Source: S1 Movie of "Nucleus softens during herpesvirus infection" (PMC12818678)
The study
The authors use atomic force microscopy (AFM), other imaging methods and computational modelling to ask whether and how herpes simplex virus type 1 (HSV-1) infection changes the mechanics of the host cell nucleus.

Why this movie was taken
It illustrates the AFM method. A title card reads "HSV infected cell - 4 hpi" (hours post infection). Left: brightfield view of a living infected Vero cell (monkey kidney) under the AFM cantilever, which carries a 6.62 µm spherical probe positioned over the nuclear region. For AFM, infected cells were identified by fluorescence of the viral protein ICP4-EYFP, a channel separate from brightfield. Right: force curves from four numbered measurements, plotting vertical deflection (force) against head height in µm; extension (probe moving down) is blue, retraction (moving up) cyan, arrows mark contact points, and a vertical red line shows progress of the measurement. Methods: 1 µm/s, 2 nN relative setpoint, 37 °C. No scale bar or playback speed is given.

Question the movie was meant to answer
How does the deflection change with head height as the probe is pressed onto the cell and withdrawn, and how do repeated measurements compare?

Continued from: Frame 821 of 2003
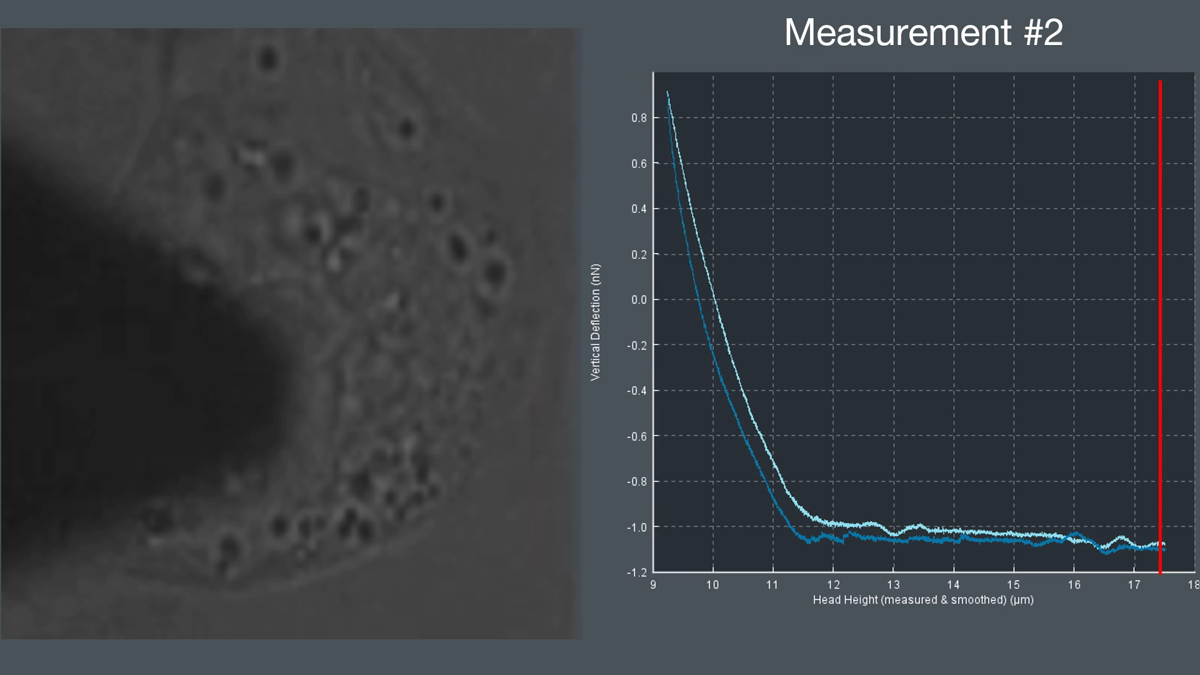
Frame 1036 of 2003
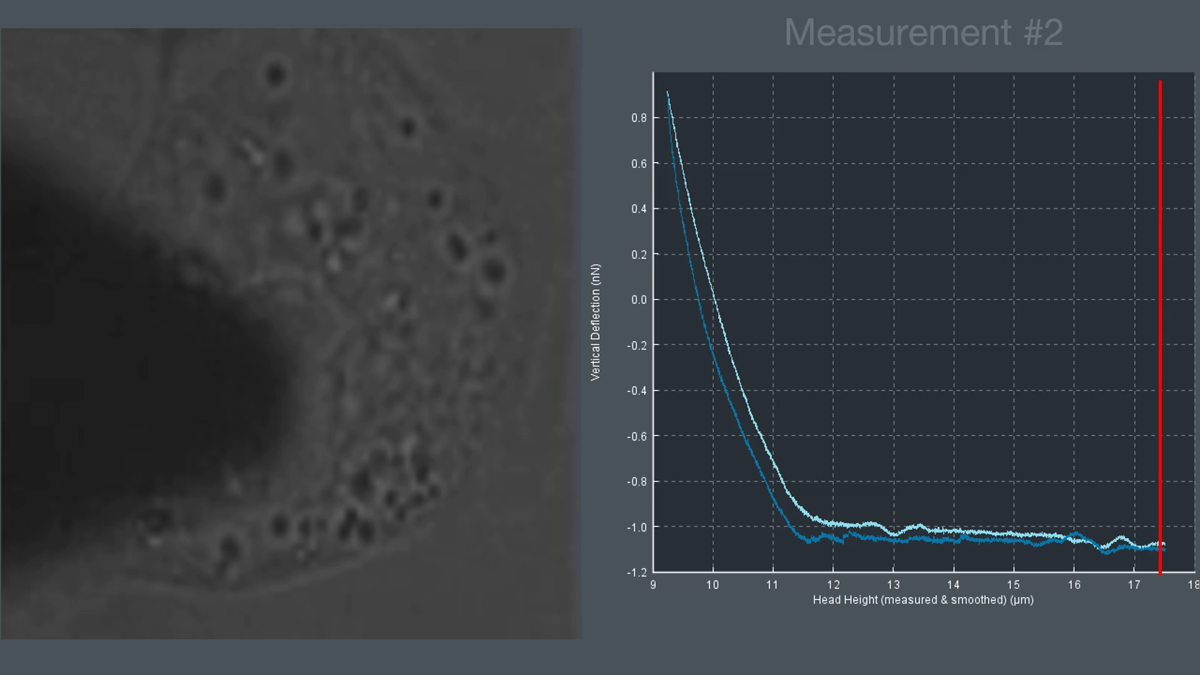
The infected cell takes a second press, and its interior again spreads sideways and returns. Outward movement starts near frame 850, peaks near 910 and ends near 975. The lower cluster and the probable nuclear border beside the tip shift by about a quarter of a large granule's width, the marginal pair by about a tenth, and the lower rim bulges with them. The pattern and size match the first press to within about 10%, so the same load deforms the visible cytoplasm in the same way. Nuclear indentation itself stays hidden.

At the end most of the displacement has gone, about 85% or more depending on the place, and both traces meet the baseline at 17.45 µm with no membrane tether seeming to pull. A small, slow remainder would fit viscoelastic recovery, but it is close to the measuring noise.

The progress line slows at the turning point and at both ends alike, as an eased animation would, and the cell shows no matching plateau under load. There is therefore no evidence of a hold or of relaxation at peak force.

After release, around frames 985 to 1010, the outermost upper granule shifts toward the cell interior while its neighbours barely move. The bead has already left by then, so this is probably vesicle traffic.

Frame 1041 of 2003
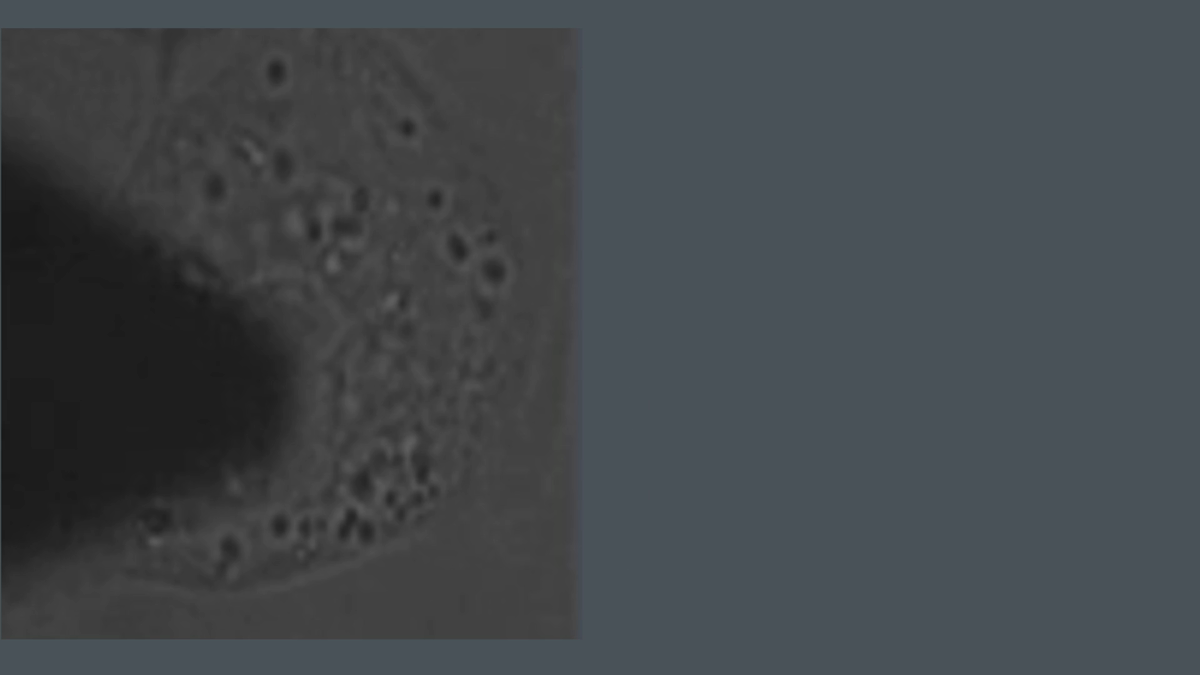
The infected cell is again between presses, unloaded, and its visible organisation has survived two 2 nN loads. The second curve has been cleared, but the cantilever is going out of focus and the cytoplasm is back close to its resting position, so the probe is above the membrane. The paired granules near the outer margin, the lower cluster and the outermost upper granule all keep their places, and the margin remains spread without visible blebbing or retraction.

The brightfield runs on without a break as the curve disappears. Small granules and fine lines look slightly crisper for a few frames, a change no larger than the ordinary compression flicker, so no vesicles have appeared.

The curved border of the probable nucleus still lies at the cantilever tip, which argues against a lasting lateral displacement. Hidden residual indentation or softening remains possible; the third curve will test that.

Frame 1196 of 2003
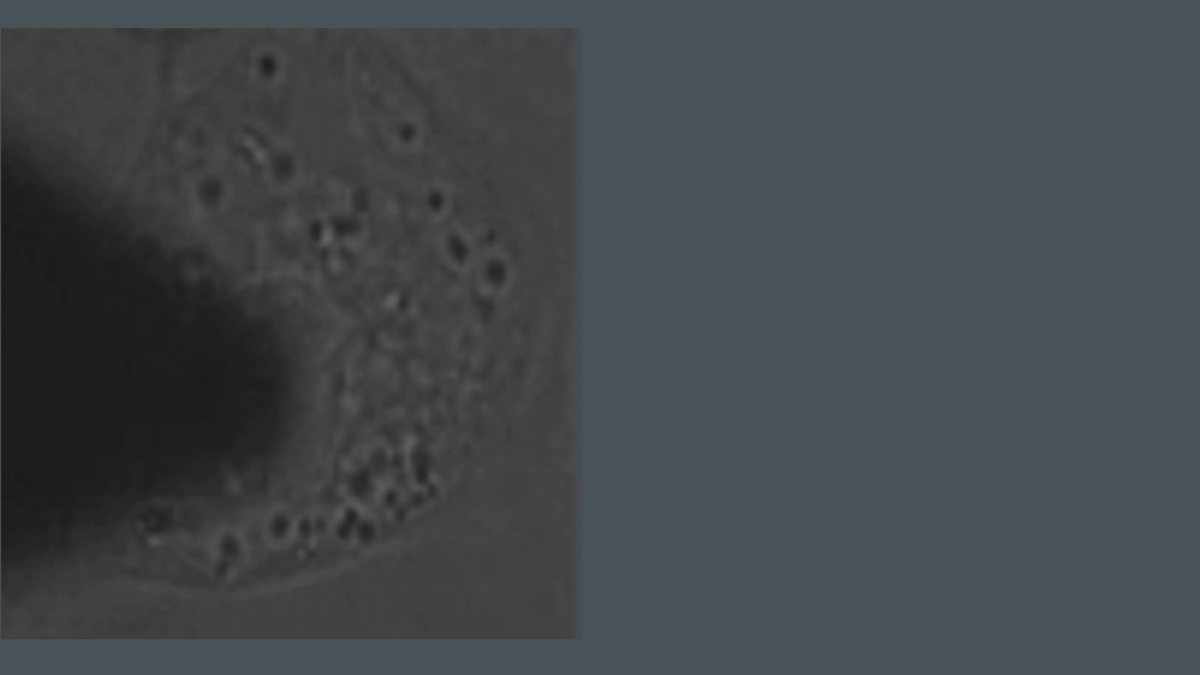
The infected cell, now free of load, keeps its cytoplasm in motion around a stable framework. The cantilever reaches its most blurred state late in this interval, so the probe is at the top of its travel, and the cytoplasm beside it stays at rest. The outermost upper granule drifts slowly toward the periphery by about half its width, mostly in the second half of the interval, reversing its earlier inward shift, while a granule in the neighbouring thin region moves slightly inward. Opposite directions and reversal fit vesicles carried along cytoskeletal tracks or diffusing between attachments, and contrast with the shared outward push during a press.

Late in the interval, granules in the upper cluster beside the probable nucleus change contrast and a bright one dims. The marginal pair and lower cluster stay sharp, so a whole-field focus change is unlikely; vesicles probably move vertically or rearrange locally. With the bead withdrawn, indentation cannot be the cause.

The curved nuclear border and spread margin hold, with no visible blebbing or retraction. Recovery of stiffness still needs the next curve.

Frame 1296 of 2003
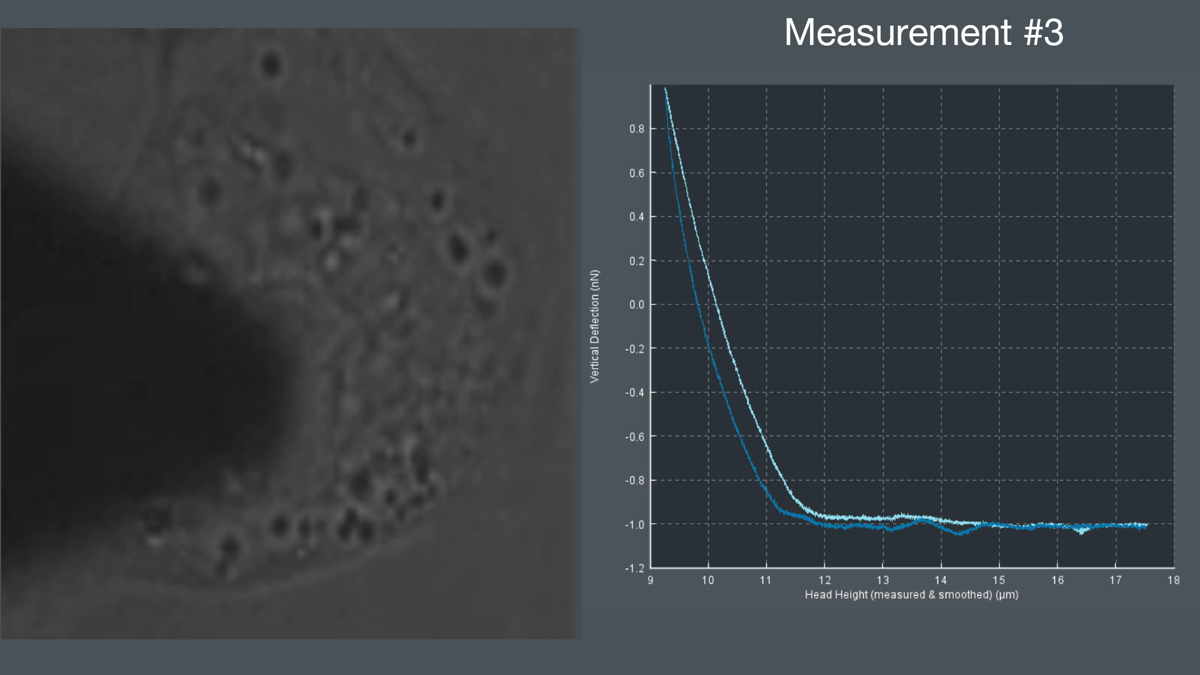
The infected cell's third recorded response closely matches its second, so repeated pressing has caused no obvious cumulative softening or stiffening. The upper trace again leaves baseline near 11.6 to 11.8 µm and reaches about +1 nN near 9.25 µm, so the same load costs about 2.4 to 2.5 µm of head travel, and the stretch from 0.5 to 1.5 nN above baseline again takes about 1.1 µm. The similar contact height also argues against a lasting dent: a surface left depressed would meet the bead lower, unless instrument drift happened to mask it.

The loop persists, with the traces about 0.3 nN apart at 10 µm, so the cell probably still dissipates energy through cytoplasmic flow and cytoskeletal rearrangement. That is about the same as in the first curve and slightly more than in the second. Dips of about 0.05 nN near 13 to 14.5 µm are no larger than the baseline ripple, so they do not establish membrane tethers.

The curve is on screen before this press takes place: the cantilever is only now coming back into focus, and the granules and margin are at their resting positions, so the cell carries no load yet.

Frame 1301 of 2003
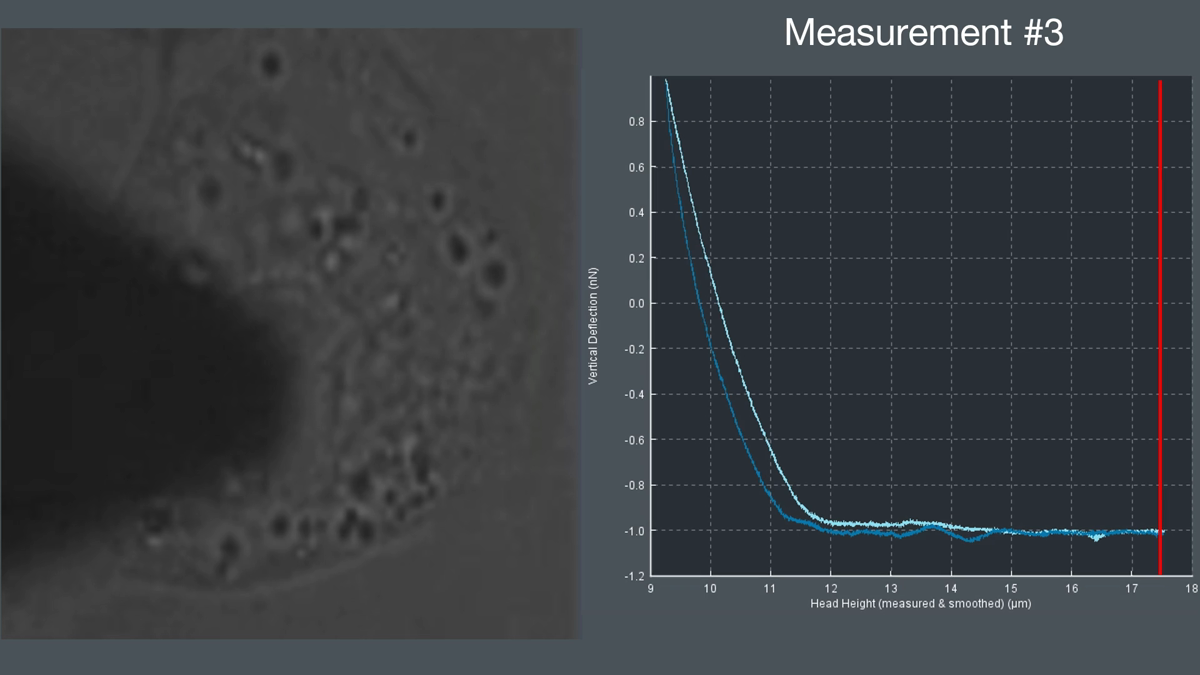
The infected cell is still unloaded shortly before its third press. The progress line has just appeared near 17.5 µm, but the cantilever has been sharpening for some time, so the real probe is already on its way down and the line does not give the time left before contact. The granules, the margin and the border of the probable nucleus are at their resting positions, and the curve is only rescaled, so neither adds evidence of a response.

The small dips far from the cell deserve a more careful reading. In other cells a membrane tether pulls with tens of piconewtons, so a 0.05 nN dip is not too small to be one. Shape is the better test: a tether usually holds a steady pull and then breaks in a step. Here the lower trace swings gradually near 13 to 14.5 µm, and the other dips briefly near 16.4 µm from an otherwise flat baseline. Fluid or instrument disturbance is therefore more likely than lingering membrane attachment.

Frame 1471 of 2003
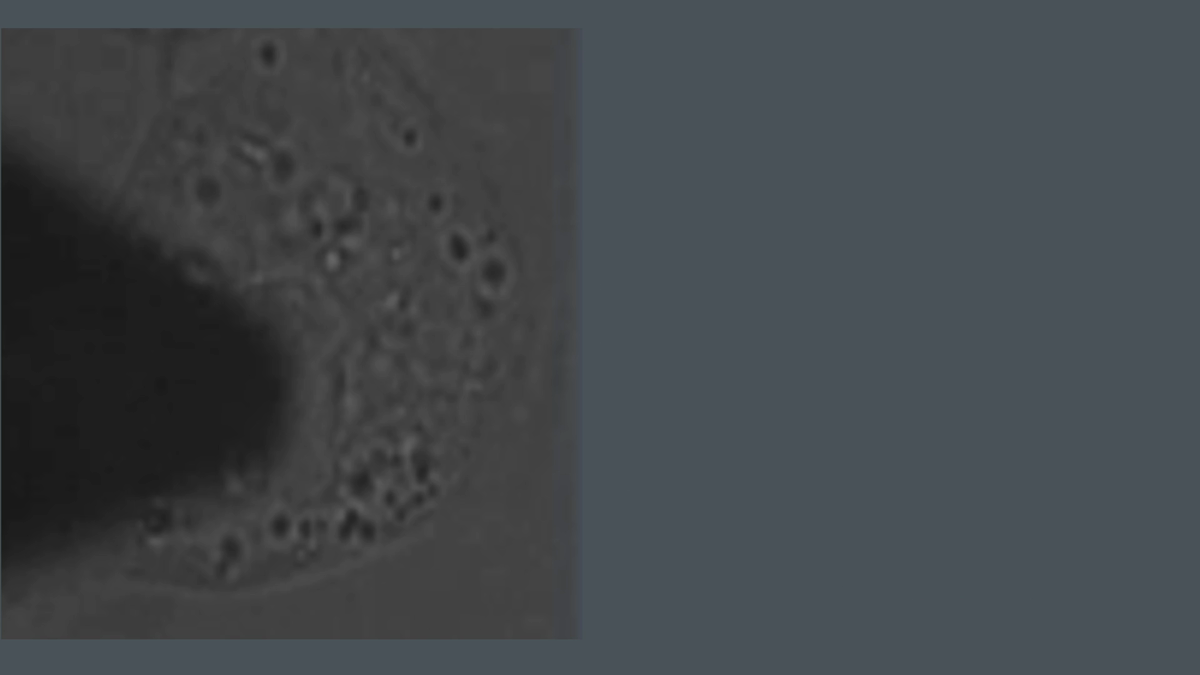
The infected cell takes its third press, and its interior once more spreads sideways and returns. Outward movement starts near frame 1350, peaks near 1406 and ends near 1470. The lower cluster and the probable nuclear border beside the tip shift by about a quarter of a large granule's width, the marginal pair by about a tenth, and the lower rim moves with them. Their size shows no growth over the three presses, so the visible cytoplasm is neither loosening nor stiffening in an obvious way.

The progress line turns near 9.3 µm a few frames before the cell's own peak and slows there as smoothly as at its ends, so it gives no evidence of a hold or relaxation. The outermost upper granule also moves outward during loading, by nearly its own width, and partly returns; that is more than its neighbours, so the push probably adds to its own wandering.

About 90% of the displacement has gone when the curve is cleared, and both traces lie on the baseline after withdrawal, so the bead has lifted off or is just doing so. The brightfield continues without a break. The border of the probable nucleus is back at the cantilever tip, leaving only its indentation hidden.

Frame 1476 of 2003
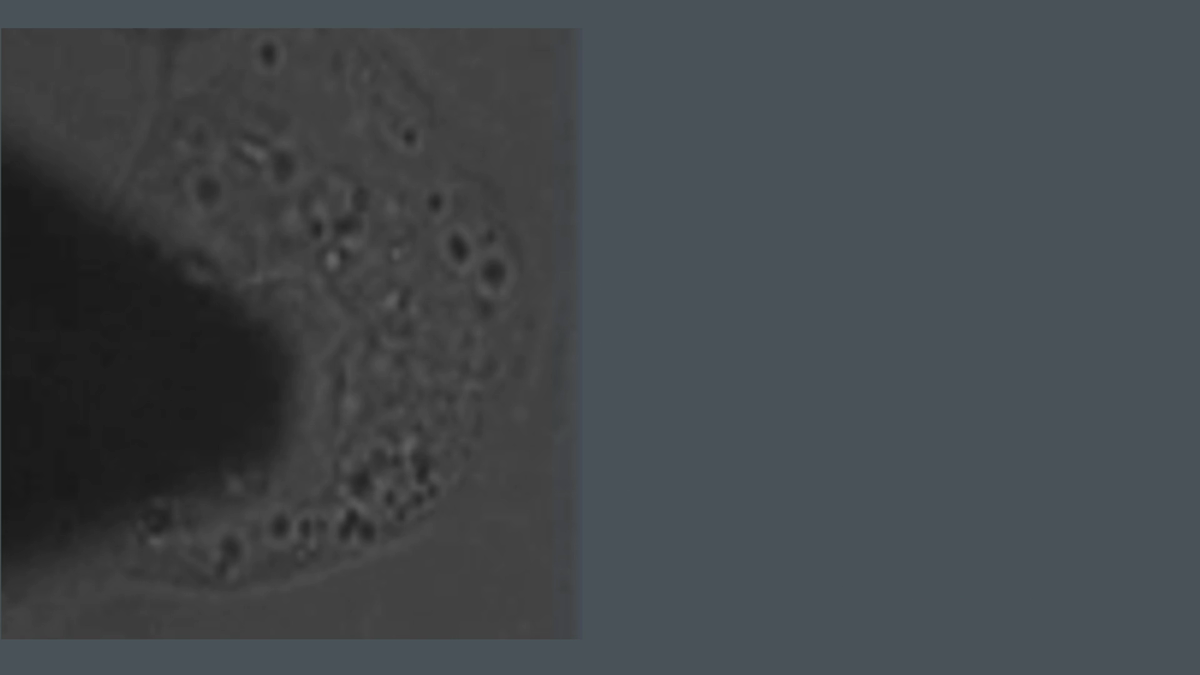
The infected cell does not visibly change over these few frames. The marginal pair, the upper granules and the lower cluster keep their places, and the cell edge stays spread, with no blebbing or retraction. The interval is too short for the slow vesicle drift seen earlier to show, so this stillness does not mean that transport has stopped.

The curved border of the probable nucleus remains beside the cantilever tip, with only slight changes in clarity. Since the neighbouring granules do not move with it, this is no evidence that the nucleus is shifting or being indented, and faint texture changes of this size are within the encoding flicker.

No force curve is shown, but the cytoplasm beside the probe has returned to within about 10% of its resting position and the cantilever is still nearly in focus, so the bead has probably only just left the membrane. The cell's outward organisation persists after three presses, but any residual softening must be judged from the fourth curve.

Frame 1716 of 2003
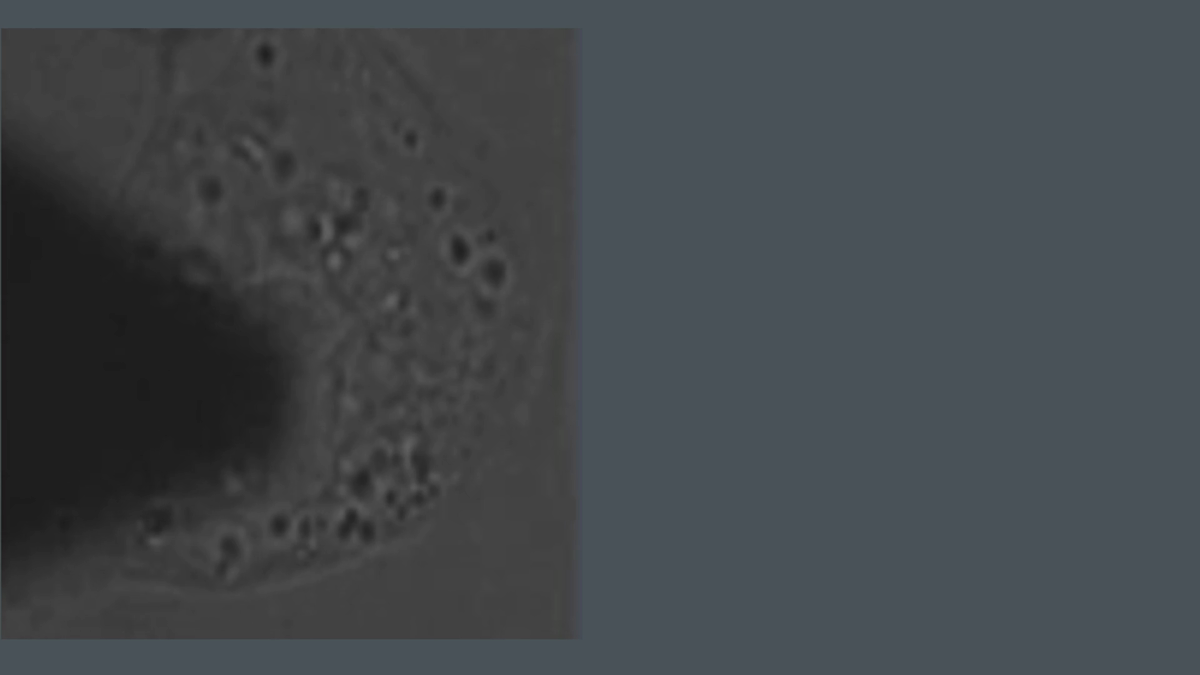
The infected cell is at rest under a withdrawn probe and keeps rearranging vesicles locally while its overall architecture holds. In the upper cluster beside the probable nucleus, a pale body becomes distinct between two dark granules about two thirds of the way through the interval and persists, while its dark neighbours shift slightly. The marginal pair and lower cluster stay put and fairly sharp, so a vesicle moving vertically through the focal plane is more likely than a general refocus. The outermost upper granule wanders by up to about half its width around its position, consistent with confined motion or a cytoskeletal attachment rather than sustained transport.

The cantilever is at its most blurred when the pale body appears, so the probe is near the top of its travel and indentation cannot explain it. The slight outward displacement left after the third press fades away early in the interval. The curved nuclear border stays in place, and the spread margin shows no blebbing or retraction after three presses. Whether stiffness is unchanged still awaits the fourth curve.

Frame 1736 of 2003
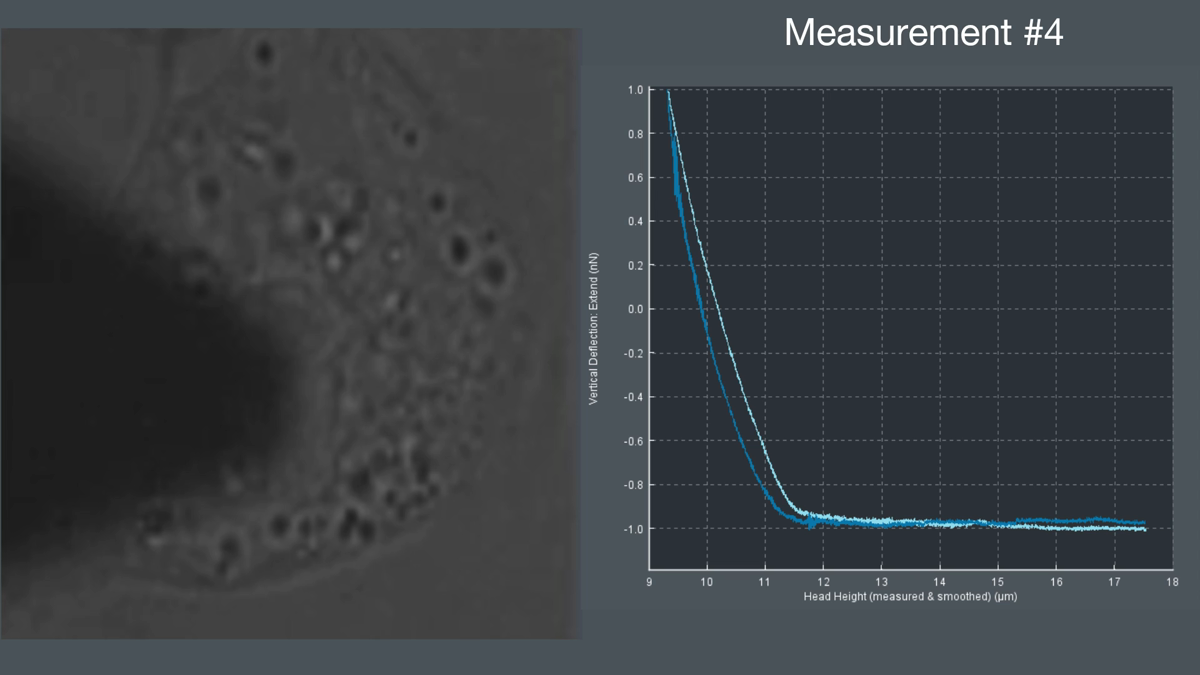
The infected cell's fourth recorded response keeps the same form, so pressing has still caused no marked softening. The upper trace leaves baseline near 11.6 µm and reaches +1 nN near 9.3 µm, about 2.3 µm of travel against roughly 2.5 µm in the previous two presses. That difference lies in the weak foot of the curve, where contact is hardest to place. In the loaded part, 0.5, 1.0 and 1.5 nN above baseline are reached at almost the same heights as before, within about 0.15 µm, and the stretch between them still takes about 1.1 µm. The data therefore do not show stiffening or compaction.

The traces differ by about 0.3 nN at 10 µm, so the cell probably still dissipates energy. Near 9.45 µm the lower trace falls steeply from about 0.8 to 0.5 nN. If the labels are swapped, this could be load dropping quickly at reversal while the cytoplasm recoils slowly, although its thickened, noisy line also suggests an instrument disturbance.

The granules hold their resting positions and the cantilever is still far out of focus, so the cell is not under load when this curve is displayed.

